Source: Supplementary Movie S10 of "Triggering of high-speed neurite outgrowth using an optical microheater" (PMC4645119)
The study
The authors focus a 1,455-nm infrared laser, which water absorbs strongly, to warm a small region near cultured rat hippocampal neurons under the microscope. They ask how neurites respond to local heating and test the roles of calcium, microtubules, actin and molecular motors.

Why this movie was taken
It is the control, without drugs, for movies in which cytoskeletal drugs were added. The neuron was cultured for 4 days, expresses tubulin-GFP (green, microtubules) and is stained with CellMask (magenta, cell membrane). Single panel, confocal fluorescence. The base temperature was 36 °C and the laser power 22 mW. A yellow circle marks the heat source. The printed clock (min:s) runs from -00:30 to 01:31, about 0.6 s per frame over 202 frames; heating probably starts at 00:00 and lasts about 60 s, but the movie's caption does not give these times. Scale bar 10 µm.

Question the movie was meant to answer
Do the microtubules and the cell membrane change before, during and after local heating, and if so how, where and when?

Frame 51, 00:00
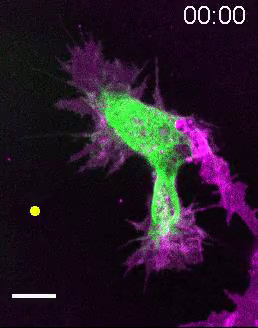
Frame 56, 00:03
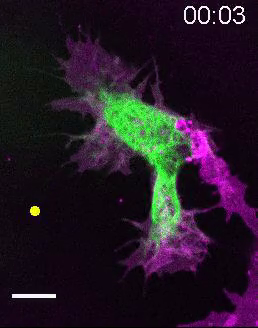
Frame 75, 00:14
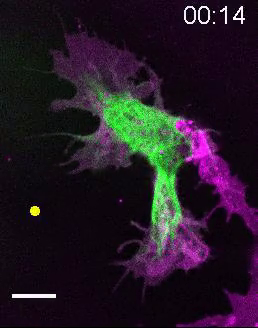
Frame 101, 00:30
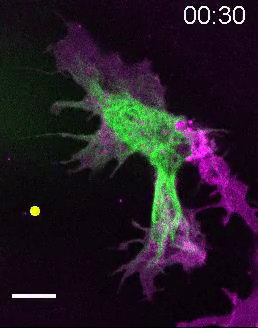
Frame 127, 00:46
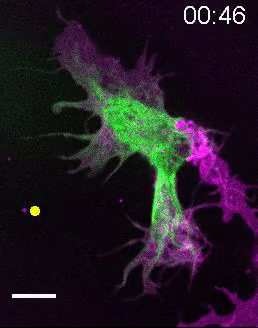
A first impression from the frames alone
Margin tubulin accumulates during warmth and is kept after cooling, like a ratchet. Tubulin-GFP relative to CellMask climbs through heating in the margins and, in the cone and lower fringe, stops climbing when heating ends. The strands and the general enrichment persist for the remaining 30 s. Membrane spread is transient while tubulin entry is cumulative, so the two follow different rules. Bundling, capture by actin or slow depolymerisation could hold the tubulin (inference). Tubulin-GFP cannot separate polymer from free dimer.

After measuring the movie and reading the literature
Warmed neuron edges gain tubulin and keep it
In one young rat neuron warmed for one minute, tubulin signal in the thin outer margins roughly doubled, mostly before the heat stopped, and stayed high for the 30 seconds filmed after cooling; whether this is new microtubules or thicker, fluid-filled margins was not tested.

The tests that would decide this finding's cause cannot be run here: there is no volume marker, no unheated tubulin movie, no second pulse and only 30 s of cooling. The count is one undrugged neuron, with all three margin regions agreeing.

A neuron's flat margins normally hold little tubulin; microtubules stop near the base of the growth cone. A minute of local warming changes that in this cell. Heat dims both dyes, so I compared frames before heating with frames after cooling. Tubulin-GFP per pixel rises 2.3-fold in pixels that stay on the cell and 1.9-2.4-fold in masks that also count lost and gained parts, including masks chosen on independent frames. Membrane dye barely changes. The unlabelled neighbour shows no green change and nothing drifts.

Most of the gain is kept. Margin green changes by less than 0.2% per second during cooling, about the bleaching rate, and the pattern is largely preserved. Membrane spread peaks early and recedes. One exception: the cone's dimmest pixels fall back while its strands stay.

The reported timing needs correcting. Tubulin does not climb until the heat stops. It saturates with a time constant of 18-25 s and rises only about 0.3% per second in the second half-minute. Cooling interrupts a process near its plateau. A ratchet implies steps that add up, which one pulse cannot show.

What holds the tubulin is untested. Strands in filopodia favour polymer. By the same test the gain is 1.3-1.7-fold in one cytochalasin D cell and about 1.05-fold in one colchicine plus taxol cell, where green is close to background. Yet the diffuse veil gains as much as the strands in fringe and lamella, and a thickening sheet would hold more cytosol beneath the same membrane. EB1-GFP gives mixed results. The likeliest account is both together (inference).

The source paper prints much of this. Figure 5c maps tubulin in this very cell after versus before heating, margins up one- to four-fold, and Figure 5a has a re-cooled frame at 61 s. Its statistics measure loss from the cone's root. EB1 speed returns to baseline on re-cooling, so growth slows without having to reverse. I found no margin time course or later retention in the parts read.

Elsewhere, actin waves widen neurites, admit microtubules and leave both enriched after passing. This is a faster, heat-driven resemblance. What is left as new is a time course and 30 s of retention in one cell.

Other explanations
1. Mainly soluble tubulin in thicker margins: about 20%. For: veil rise, weak EB1-GFP rise in dim pixels. Against: strands, cone veil falling back, no rise in S12 although its membrane remodels. S12 does not exclude it: taxol may empty the free-dimer pool (inference) and its signal is near background.
2. Mainly polymer, captured or slow to disassemble: about 13%. For: strands, S12, cold- and drug-resistant neuronal microtubules. Against: diffuse rise in two of three regions.
3. Focus or cell-height change: about 4%. Against: neighbour CellMask returns to 0.96-1.05, slow rise of opposite sign in body and margin.
4. True ratchet with one-way steps per pulse: about 2%; not testable, one pulse only.
5. Display or ratio artefact: about 1% for the rise, but real for the first reader's kinetics.

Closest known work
Nearest: PMC4645119 (source, passages and figures opened). Same cell, margin gain mapped after heating, one re-cooled frame. Left as new: the saturating time course and 30 s retention, in one cell.
PMC4805541 (opened, passages): actin waves widen neurites, admit polymerising microtubules, and EB1 number, volume and microtubule enrichment linger after the wave. Same: transient actin event, lasting gain. Differs: spontaneous or Rac1-triggered, minutes, no heat, used a volume marker.
PMC8131560 (opened, passages): neuronal microtubules resist cold and drugs. Differs: cold, not a heat pulse.
PMC11609584 (opened, passages): heating methods review; mentions tubulin repolymerisation, no retention in neurites in the passages read.
PMC13335755 (not opened, abstract only): laser accumulates purified tubulin; not cells.

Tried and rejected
Thresholded masks with one far background gave jumps in fringe area from green haze; replaced by local background and fixed masks. Intensity bins on persisting pixels gave S12 0.79 with CellMask 0.81, a selection effect; the union mask gives 1.05 and 1.02. Green/CellMask rejected as main measure because of unequal quenching. Soma reference limited by saturation. S9 failed as volume marker; S13 is weak and mixed. Searches 24-28, 31-34 and 38 (titles and abstracts) found no paper on tubulin retention in neurites after a heat pulse.

